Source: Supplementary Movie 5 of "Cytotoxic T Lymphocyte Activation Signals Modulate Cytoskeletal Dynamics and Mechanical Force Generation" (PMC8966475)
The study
The authors activate naive CD8+ T cells from OT-I mice in culture for three days with peptide-MHC and the co-stimulatory protein B7-1 (two signals, 2SI), or with these plus the cytokine IL-12 (three signals, 3SI). They then compare the cytoskeleton and mechanical forces of the two kinds of cell when they meet a surface coated with anti-CD3 antibody, which stimulates the T cell receptor and stands in for a target cell.

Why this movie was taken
It is an example of a traction force microscopy experiment. One 3SI cell is on a soft polyacrylamide gel (about 1 kPa) coated with anti-CD3. Left: brightfield view of the cell. Right: fluorescent beads (red) embedded at the top of the gel, same field; bead movement reports deformation of the gel. The cell itself carries no fluorescent label. Widefield imaging, one frame every 15 s for 15 min (clock 0 to 900 s), started within 5 min of adding cells, so time 0 is not necessarily first contact. Scale bar 10 µm.

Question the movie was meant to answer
Does the cell change in shape or contact with the gel over time, and do the beads beneath and around it move, when, where and in which direction?

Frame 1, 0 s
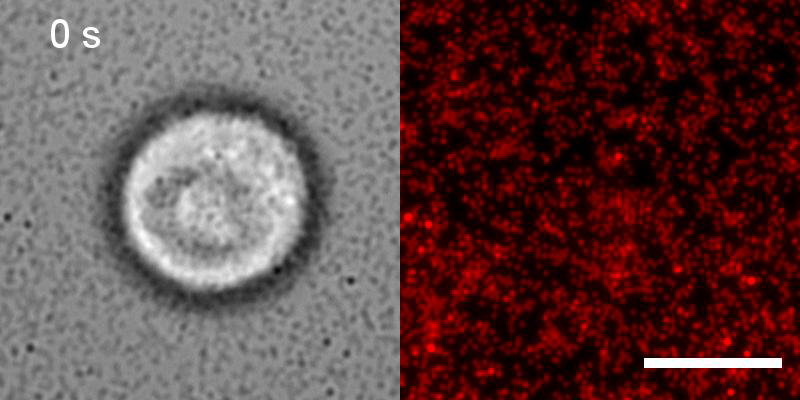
A cytotoxic T lymphocyte, primed for three days with antigen, B7-1 and IL-12, has settled on a soft gel whose anti-CD3 coating imitates a target cell by engaging the T cell receptor complex. In T cells generally, receptor triggering drives Arp2/3-dependent actin assembly that spreads the membrane over the target, while retrograde actin flow and myosin II pull inward on bound receptors and integrins. This contact, the immune synapse, is where the cell directs perforin and granzymes, and the force itself is thought to help receptor signalling and killing. Here anti-CD3 is the only stated ligand, so any pull probably passes largely through the receptor complex. Because the gel is elastic, beads shifting toward the cell centre would report contraction, and outward shifts would report pushing or relaxation.

At present the cell is rounded and about 13 µm across, the size of an activated blast, with a smooth, strongly refracting edge and no visible lamella or protrusions. It therefore looks little spread, though brightfield could miss a thin sheet or a small contact underneath. Its mottled interior probably reflects nucleus and organelles, but granules cannot be identified without a label. The beads give only a starting pattern: one frame cannot show whether the gel is already strained, and contact may have begun earlier.

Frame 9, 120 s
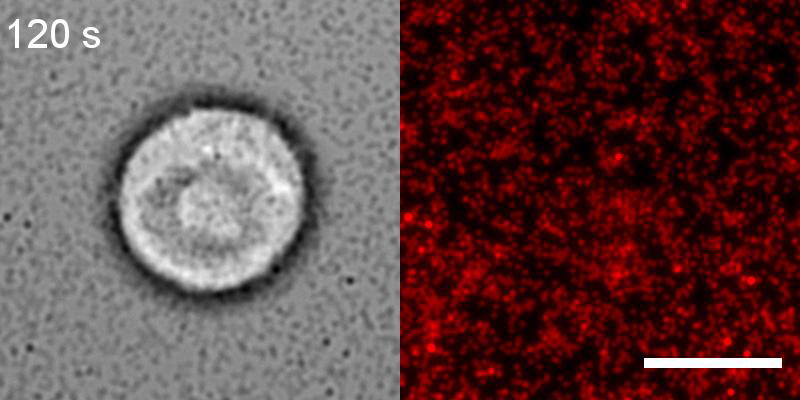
The T cell is flattening slightly and is already pulling on the gel. Beads beneath its rim shift toward the cell centre, by only about 0.02 µm at 30 s but about 0.05 µm by 120 s, on every side and fading within a few micrometres outside the edge. The shift is too small to catch by eye. A ring of inward displacement is what a contracting contact edge would produce. Retrograde actin flow and myosin II probably drive it through receptor-bound anti-CD3, though neither is labelled. In other work, T cells touching anti-CD3-coated beads pushed first and then pulled (PMC3091878). No outward phase appears at the rim here, but contact may have begun before 0 s.

Spreading is marginal: the outline grows by 0.1-0.3 µm while its lower right draws in by about as much. The dark refractive rim narrows, as expected if the cell's sides become less steep. From about 75 s the margin becomes uneven, with small bumps and a notch, and a bright streak sharpens near one side, probably ruffles or folds. The interior landmarks hold their places, so the cell is neither crawling nor turning.

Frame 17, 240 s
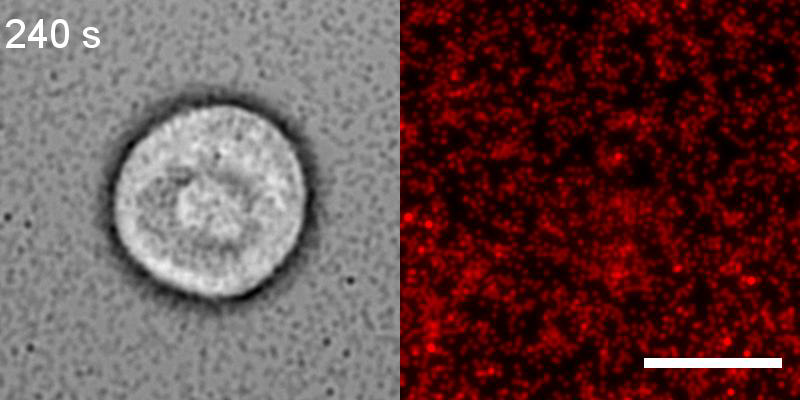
The T cell strengthens its inward pull while it spreads. Beads just inside the edge now sit about 0.08-0.09 µm closer to the cell centre than at 0 s, up from about 0.05 µm at 120 s, and beads 2-3 µm outside the cell are drawn in by about 0.03 µm. The shift is inward on every side, and beads under the cell's middle barely move. Protrusion and contraction therefore run together: actin polymerization probably extends the edge while retrograde flow and myosin pull on receptor-bound anti-CD3 behind it, although none of these is labelled.

The outline widens by about half a micrometre, to roughly 14 µm, a clearer gain than before 120 s. The gain is uneven: the left and lower margins advance by 0.3-0.4 µm, the top by less, and the right edge hardly at all. The dark refractive rim thins further. The earlier notch smooths out, and by 240 s one part of the lower edge bulges slightly beside a flatter stretch. The bright streak lengthens parallel to the edge, then fades while lying slightly farther inside it, perhaps a ruffle or fold flattening. The central landmarks stay in place, so the cell is spreading rather than migrating.

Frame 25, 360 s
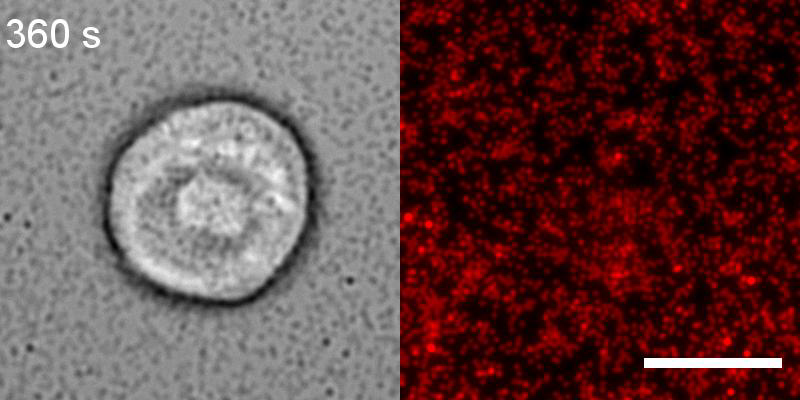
The T cell keeps spreading at about its earlier pace, and its pull on the gel levels off. It gains roughly another half micrometre, to a little over 14 µm across, while its round outline becomes faintly polygonal: blunt corners separated by straighter stretches, clearest along the lower right and upper left. The upper-right shoulder moves late, by about 0.3-0.4 µm from 300 to 345 s. Actin-driven advance probably differs around the margin, with cortical tension straightening the lagging parts, although neither is labelled.

The beads stay drawn inward on every side, by about 0.09 µm just inside the edge, only slightly more than at 240 s. The displacement is largest beneath the advancing left margin and weaker beneath the two straight stretches. Pull is therefore not what holds those stretches back in any simple way; protrusion and traction may both be stronger where receptors are better engaged.

From about 315 s, bright patches sharpen in an incomplete arc between the cell's centre and its upper and right margin. These could be membrane folds, a change in slope where the thicker cell body meets a flattening periphery, or organelles. The central landmarks stay put, so the cell is still not migrating.

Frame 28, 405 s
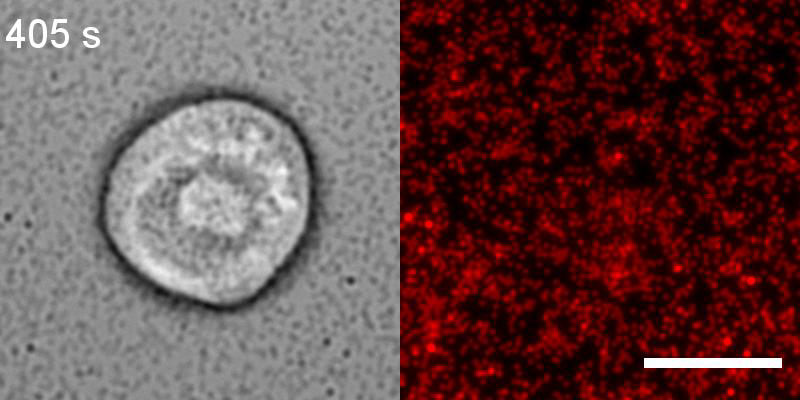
The T cell reaches its strongest pull so far just as its spreading becomes visibly uneven. Beads just inside the edge now sit about 0.12 µm closer to the centre than at 0 s, up from about 0.09 µm, and single spots beneath the left margin have moved by almost 0.2 µm. The displacement is inward on every side, largest under the advancing left margin and smallest under the straight lower-right stretch. The corner thus advances over gel that is being drawn the other way, as expected if actin grows outward at the edge while retrograde flow and myosin haul back on bound receptors. None of these is labelled.

The left and lower margins push out by about 0.3 µm, while the right and top edges move by about 0.1 µm. The faint corners sharpen into two blunt ones, joined to straight stretches at upper left and lower right that advance little. Because the central landmarks stay put, this is local spreading rather than migration.

The bright patches in the upper and right arc persist, and the one nearest the right edge becomes more forked. Their persistence makes brief ruffles less likely than lasting folds, a slope in the cell surface or organelles.

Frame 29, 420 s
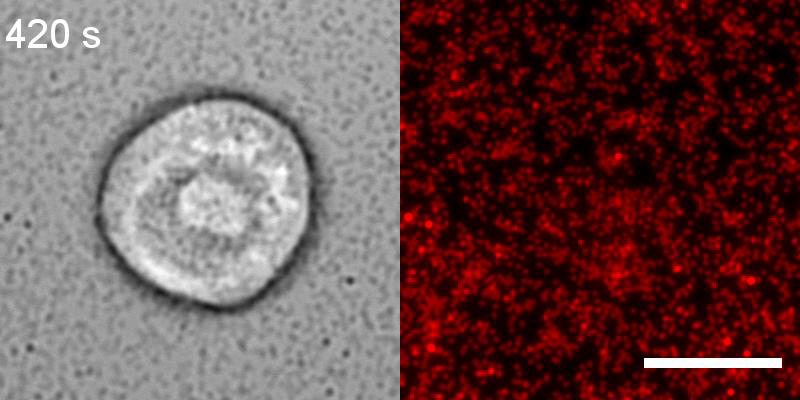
The T cell extends its left margin by about 0.2 µm in 15 s, with smaller gains along the lower left and lower right, while the top and right edges hold. This side was already advancing by 405 s, so the movement continues the uneven spreading at a local rate somewhat above the cell's earlier average. Locally faster actin assembly, perhaps with new receptor contacts on the anti-CD3 holding the membrane down, would explain it; cortical pressure pushing out a weakly held edge is an alternative. Because the central landmarks and the opposite edge stay put, the cell is enlarging its footprint rather than shifting sideways.

The pull on the gel holds near its highest level. Beads beneath the rim remain displaced inward by about 0.1 µm on average, including those under the left margin, and show no clear further shift in this interval. The new advance therefore brings no outward push on the gel, and it does not require the pull to let go first.

The bright patches in the upper and right arc keep their positions with only small changes in contrast, so they are not carried along with the advancing side.

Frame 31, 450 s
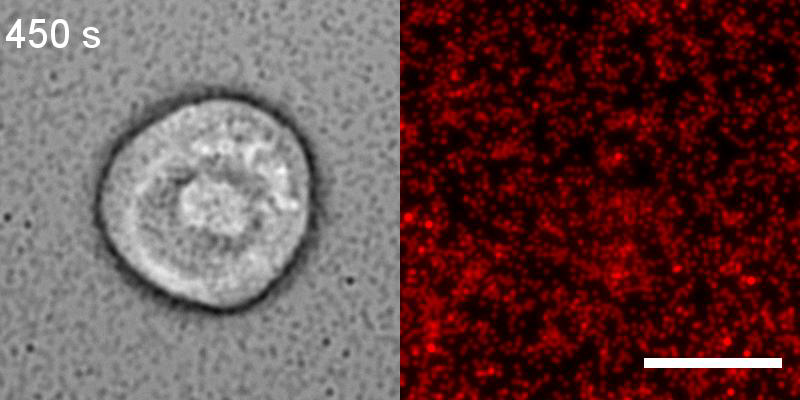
The T cell keeps enlarging its footprint, but its left margin slows. That margin holds the ground gained by 420 s, so the advance was not a ruffle that folded back, and it adds only about 0.1 µm in 30 s. The blunt lower corner and the lower right gain 0.1-0.2 µm, while the top and right edges hold. The footprint grows only slightly more slowly than in the minute before, so this is a shift in where the edge advances rather than a pause. Protrusion and retrograde flow are probably more nearly balanced on the left, with receptor-bound anti-CD3 helping to retain the new edge; none of these is labelled.

The pull eases slightly but persists: beads just inside the edge remain about 0.09 µm inward of their positions at 0 s, on every side. The cell therefore holds its larger footprint under tension.

The forked bright patch near the right edge becomes narrower and more knotted without moving outward, which could reflect membrane folding, organelle rearrangement or a small change in height or focus.

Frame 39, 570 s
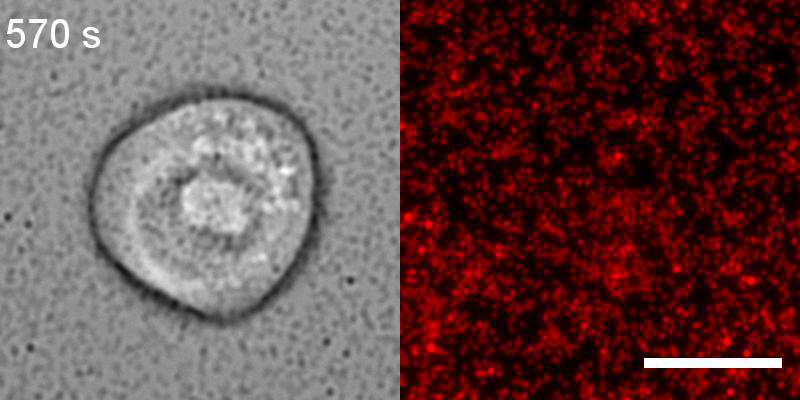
The T cell spreads while keeping a sustained pull, and the zone of pull moves outward with its edge. Beads just inside the margin stay drawn in by about 0.09 µm, but the radius of greatest displacement shifts outward by about 1 µm, and beads left farther behind the edge begin to ease back. This fits traction concentrated at the contact periphery: as new membrane attaches, probably through receptors on anti-CD3, it takes up the load and older regions are released.

The left margin and the lower corner each advance by about 0.5 µm, and the upper-right shoulder by a similar amount, mostly after 495 s. The lower corner advances to 510 s, holds until about 540 s, then moves again. The right edge adds about 0.2 µm and the top barely moves, so the cell becomes more angular. Actin assembly probably drives the corners, while cortical tension keeps the lower-left side between them nearly straight.

The forked patch near the right edge breaks into smaller spots, more appear in the upper periphery, and the lower-left band grows fainter. The cell probably thins at its margin, making small internal structures easier to see; organelle movement or focus could contribute. The central landmark stays put, so this remains spreading.

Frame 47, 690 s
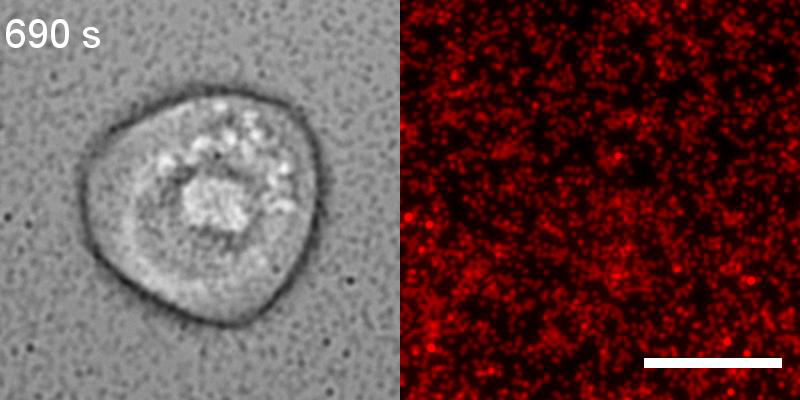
The T cell keeps enlarging its footprint while its pull on the gel begins to weaken. Inward displacement just inside the edge falls from about 0.09 to 0.08 µm, mostly after 630 s, and the beads beneath the cell's inner half drift outward by about 0.01 µm. Less myosin activity, slower actin flow or weaker receptor coupling could each lower the pull; the movie cannot separate them. Beads beneath the rim are still inward of their positions at 0 s on every side, including under the advancing corner.

The left margin gains about 0.6 µm, more than half of it by 615 s, then nearly holds before a late advance. The lower corner gains less and sharpens, while the top and right edges move about 0.2 µm. From about 600 s the dark rim pales where the cell is advancing, at the left, lower corner and upper right, and partly breaks up at upper left by 675-690 s, as expected if a steep edge is becoming a shallow, sheet-like margin. A focus change is less likely because the lower-left rim stays dark.

The upper patches resolve into rounded spots, and another emerges beside the central landmark from about 630-645 s. Their form and persistence favour vesicles or other organelles over surface folds, but cannot identify lytic granules.

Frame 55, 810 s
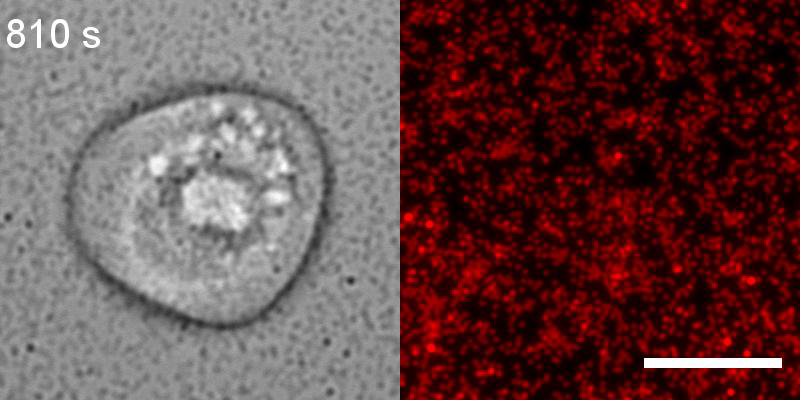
The T cell spreads at its fastest while its grip on the gel relaxes. Its footprint grows by about a tenth in two minutes, yet the inward displacement beneath the rim roughly halves, from about 0.08 to 0.04 µm. Beads at the rim therefore move outward, back toward where they were at 0 s. Weaker contraction or slower retrograde flow would leave more actin assembly as net advance; receptors slipping from the actin would also lower traction. Which of these acts is a guess without labels.

The cell widens from about 16.5 to 18 µm while its height barely changes. The left margin gains about 1 µm, with a brief slowing around 720-750 s, and the previously slow right edge advances by about 0.4-0.5 µm. Both move away from a stationary central landmark, so this remains spreading rather than migration.

The rim pales further nearly all round, most at the left, and the broken upper-left stretch fills in, turning the blunt corner into a smooth arc. This supports a thin, sheet-like margin whose lagging part has caught up, although some softening could be focus.

The leftmost rounded spot moves outward by about 0.6 µm over the interval, and the forked feature near the right edge becomes compact. Independent changes like these favour organelles over fixed folds, but do not identify lytic granules.

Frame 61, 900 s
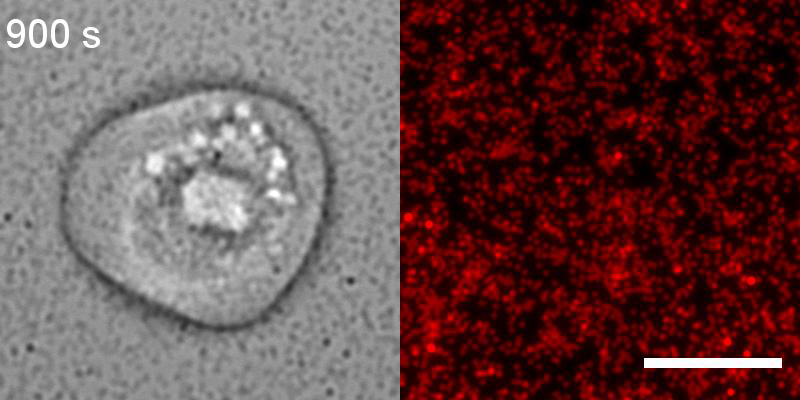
The T cell has nearly released its inward pull by the end, and its spreading slows. Beads beneath the rim are only about 0.02 µm inward of their positions at 0 s, down from about 0.04 µm at 810 s. Those under the middle of the cell lie 0.04-0.05 µm outward, after a slow drift through the movie. The cell may be pressing its centre into the gel, or strain already present at 0 s may have relaxed; without a cell-free reference these cannot be told apart.

The left and upper-left margins advance by about 0.5 µm, mostly by 870 s. The other edges add only 0.1-0.25 µm, so the faster two-sided spreading was temporary. The central landmark stays put, and the pale left rim persists without folding back, so the fading pull does not bring retraction.

The upper rounded spots keep rearranging: one shifts by about 0.5 µm, another fades as neighbours brighten, and the compact feature near the right edge becomes narrow and branched again. This fits organelles moving in depth as well as sideways, though their identity remains unknown.

Over 15 min the cell has widened from about 13 to nearly 19 µm, almost doubling its projected area. Spreading therefore continued both while the pull rose and while it faded.

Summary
This IL-12-primed cytotoxic T lymphocyte treats the anti-CD3 gel as a target: it spreads over it and pulls on it. Receptor triggering is known to drive actin assembly that spreads the contact, opposed by retrograde flow, myosin and cortical tension; none of these is labelled here. The cell began round, about 13 µm across, and its dark refractive rim thinned as it slowly flattened, gaining most at its left and lower sides by 240 s. By 360 s its outline was faintly polygonal, and spreading then concentrated at blunt corners. From about 600 s the advancing margins paled, probably becoming sheet-like. Growth of the footprint was never reversed and was fastest from 690 to 810 s. By 900 s the cell was nearly 19 µm wide, with almost double its projected area. Its central landmark stayed in place, so it spread without migrating. Meanwhile its pull on the gel rose over the first 7 min, held, and faded after about 630 s. Rounded internal spots emerged and rearranged from about 570 s.

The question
The movie answers it. The cell goes from round (0 s) through faintly polygonal (360 s) and cornered (420 and 690 s) to broad and asymmetric (900 s), although brightfield cannot show which membrane touches the gel. The beads move toward the cell centre on every side, most just inside the cell edge, with the shift fading over a few micrometres outside. Relative to 0 s this inward shift is about 0.05 µm at 120 s and 0.09 µm at 240-360 s. It peaks near 0.12 µm at 405 s, with single spots almost 0.2 µm, and stays about 0.09 µm to 570 s as the zone moves outward with the edge. It then falls to about 0.04 µm at 810 s and 0.02 µm at 900 s. These shifts are too small to see by eye. Beads under the cell's middle drift 0.04-0.05 µm outward by the end. The pattern reports a contractile ring of traction that builds, holds and relaxes. Strain already present at 0 s is not included, and displacement is not yet force.

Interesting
First, pull and spreading come apart. Pull is greatest near 405 s, yet the cell spreads fastest from 690 to 810 s, when pull is halving. Falling contraction, or receptors slipping from the actin flow, could leave more assembly as net advance. With CTLs on micropillars, adding ICAM-1 to peptide-MHC raised force substantially (PMC9184626), so a pull on anti-CD3 alone might be poorly sustained; that is a guess. I am confident of the timing in this cell, not of the cause. Actin and myosin imaging with bead tracking, plus ICAM-1 and a cell-free reference, would test it.

Second, spreading is lopsided. The left edge gains roughly 4 µm and the right under 2 µm, while the rounded spots stay in the upper and right arc, away from the broadest thin margin. This could reflect a polarity axis. I am confident of the layout, but not of its meaning in one cell. Imaging actin and the centrosome in many cells would test it.

Third, the rounded spots sharpen and rearrange as the cell flattens. They are probably organelles, perhaps vesicles or lipid droplets; calling them lytic granules would be a guess, and flattening may simply reveal them. Granzyme B, LysoTracker and lipid dyes in three-dimensional imaging would identify them.

